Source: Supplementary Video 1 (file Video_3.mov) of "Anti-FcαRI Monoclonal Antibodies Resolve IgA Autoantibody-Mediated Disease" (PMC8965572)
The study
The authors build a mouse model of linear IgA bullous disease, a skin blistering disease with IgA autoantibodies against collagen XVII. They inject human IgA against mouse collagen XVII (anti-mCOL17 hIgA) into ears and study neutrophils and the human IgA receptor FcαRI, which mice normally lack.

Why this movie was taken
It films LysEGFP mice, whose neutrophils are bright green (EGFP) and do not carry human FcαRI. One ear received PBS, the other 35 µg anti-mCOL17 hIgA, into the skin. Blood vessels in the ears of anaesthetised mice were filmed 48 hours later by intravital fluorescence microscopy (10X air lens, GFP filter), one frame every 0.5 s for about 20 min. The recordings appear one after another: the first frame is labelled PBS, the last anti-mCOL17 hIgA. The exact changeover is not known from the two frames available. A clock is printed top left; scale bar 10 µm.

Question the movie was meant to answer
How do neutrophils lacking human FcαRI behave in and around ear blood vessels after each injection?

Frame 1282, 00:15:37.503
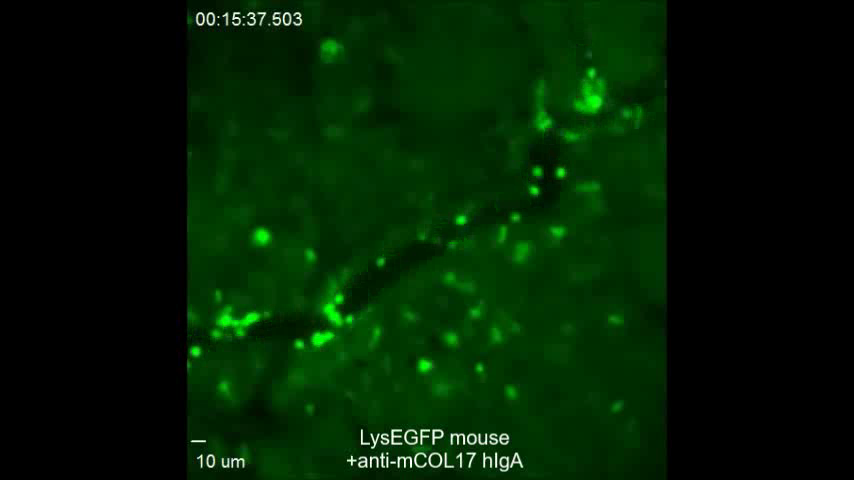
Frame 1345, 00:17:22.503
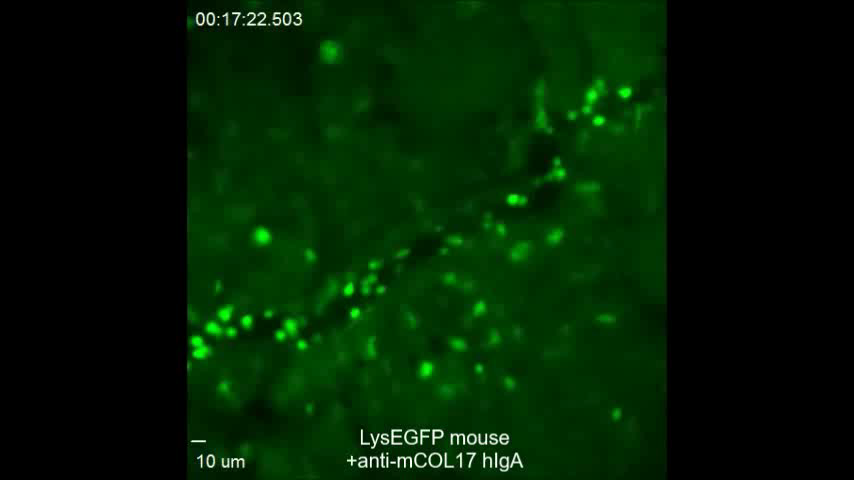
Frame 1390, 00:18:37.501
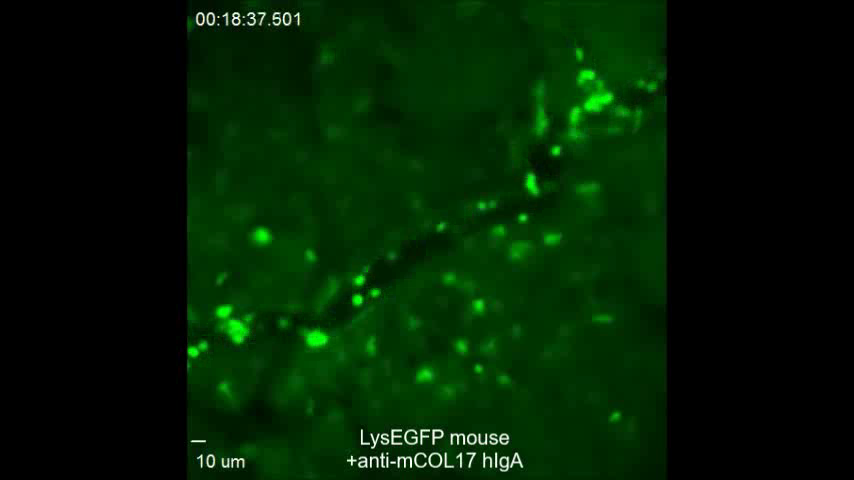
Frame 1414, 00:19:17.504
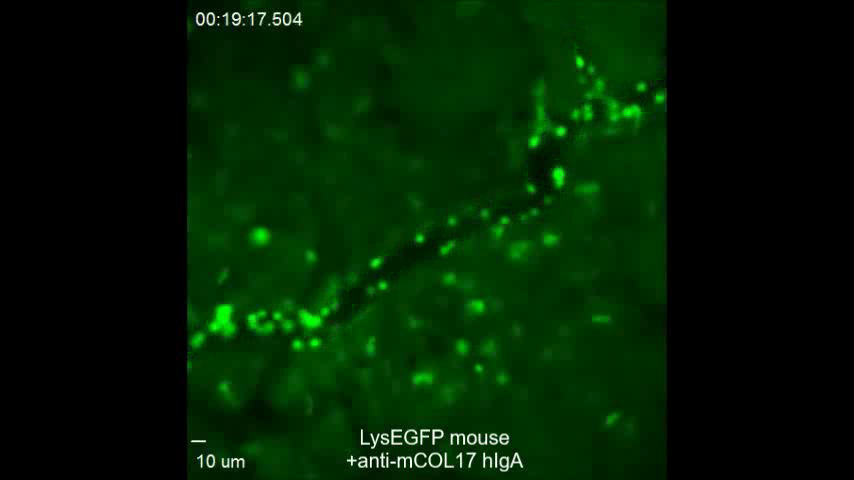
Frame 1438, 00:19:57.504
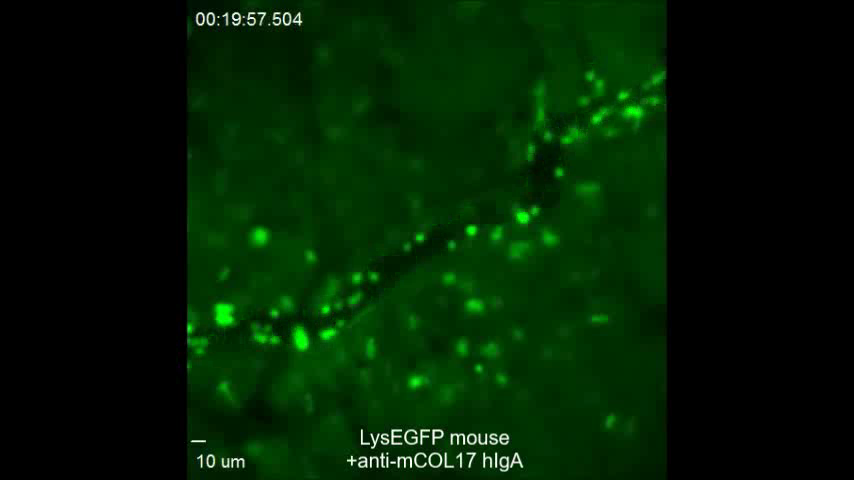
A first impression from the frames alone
Neutrophil clumps form and let go as groups. Seen: dense multi-cell clumps at about 15:37, 18:37 to 18:47 and 19:57 alternate with separate cells at the same stretch; the notes record clearing within 5 s and a possible group moving at about 5 µm/s. The lower wall is the outer wall of the bend for flow running from the sharp bend to the near end. Known: rolling neutrophils can tether to adherent ones through L-selectin and PSGL-1. Inference: cell-to-cell bonds plus disturbed flow at a bend could turn steady arrivals into packets, a traffic-jam behaviour. Releasing packets could generate downstream waves without any change in supply.

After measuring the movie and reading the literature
Neutrophils pile up at a slow vessel bend
In one vessel of an antibody-injected mouse ear, rolling neutrophils pile up at a bend where even lone cells slow down; the piles thinned rather than emptied in 8 of 9 cases, and bonds between the cells are neither shown nor excluded.

Single-cell tracking at the original rate, flow measurement and receptor blocking cannot be done on this file, so the mechanism is untested. What follows concerns one vessel in one ear, sampled every 5 s.

Neutrophils entering an inflamed venule roll along its wall, and any stretch that slows them becomes crowded. Clumps do sit at the lower, outer wall of the gentler bend at 15:37, 18:37-18:47 and 19:57. Over the last seven minutes this wall holds 3.9±1.4 cells. It reaches five or more in 18 of 80 frames, forming 10 episodes. Of the 9 that end within the movie, only 1 empties the wall, over 10 s, with refilling 5 s later; the other 8 merely thin (counted). Joint movement is suggested by eye in two events, about 4.6 µm/s in one. The upper-wall clump in the near segment does not let go at all.

The site itself is slow. Before crowding, 0.62 of 72 lone detections at the lower wall stay nearby for 5 s (chance 0.36), against 0.14 of 22 at the opposite wall and about 0.2 in the straight part. Arrivals are already bursty: the signal beside the sharp bend reappears downstream after 5, 15 and 25 s (r 0.69, 0.57, 0.41). So the bend is not needed to make packets, though it may reshape them, and supply explains its lower wall poorly (r 0.28; 0.15 late).

Is more than crowding needed? Results divide. Random placement of measured cells with overlap allowed gives the observed clump area (180±8 against 183 px), and losses are no more abrupt than gains. But forbidding overlap gives 139-168 px, while straight segments show no excess. Early on, cells with neighbours stay more than chance (0.74 of 23 against 0.27; 5 of 5 with two or more), although matching to another member of the group inflates this; in the crowded period the difference is nearly all chance (0.87 against 0.84). Weak bonds therefore remain possible, about one in five.

Small groups also appear in PBS ears, by eye, in both PBS recordings examined, so grouping as such needs no antibody. The bend effect has no comparable second vessel. Videos 1 and 4 are copies.

The paper's intravital text and Fig. 2 give only minimal recruitment and a cell count. Reversible rolling clusters are known, with a blocking test, in L-selectin mutant mice (PMC5437312). What is left here is a pile-up site at one bend, best read as crowding at a slow place under bursty, rising supply.

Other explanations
1. Reversible cell-to-cell bonds plus bend flow (the reader's idea), about 20%. For: items (a) and (b) above, and apparent joint movement in 2 events. Against: full clearing in only 1 of 9 ended episodes; in the crowded period stay is 0.66, 0.75, 0.87 for 0, 1, >=2 neighbours but chance is 0.57, 0.64, 0.84, and median steps are 4, 2, 4 px. No blocking test.
2. The bend makes packets out of steady arrivals, about 5%: arrivals upstream are not steady and the bands precede the bend. Reshaping of the bursts by the bend is not excluded (r only 0.41).
3. Vessel-wide flow changes move all cells together, about 5%: no clear upstream surge around 1396-1402, but interval speeds there are noisy (7-60 px), so this is weak.
4. Display artefact, about 5%: frames are not repeats and only 0.08% of image pixels are saturated, but blur and projection merge touching cells and exaggerate clumps.

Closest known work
Nearest opened: PMC5437312 (passages). LysM-GFP neutrophils in cremaster venules of L-selectin N138G mice roll in unstable clusters, up to nine cells, that enlarge and break up; anti-L-selectin disperses them; most wild-type cells roll singly. Same: rolling GFP neutrophil groups that grow and part. Differs: mutant receptor, blocking test, no bend. What is left as new here is only the pile-up site at one bend in mice not carrying that mutation.
PMC6008471 (passages): leukocyte adhesion in engineered venule expansions; geometry matters; no bend or clump passage found.
PMC6107195 (abstract only): adhesion towards the inner wall of a curved in vitro channel; here it is the outer wall.
PMC8089477 (abstract only): lung neutrophils slow and cluster after E. coli; infection, lung.

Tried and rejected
Point-pair clustering against shuffled frames: pairs below null in every zone (bend 105 vs 142±8, straight ratios 0.30-0.82); not used as evidence against attraction because the detector merges touching cells. First detector run found no cells through a filter error. Late nearest-neighbour links and bulk shifts in the straight part are at or near chance and not used for speeds. Duplicate frames and saturation rejected. Video_1 and Video_4 rejected as replicates.

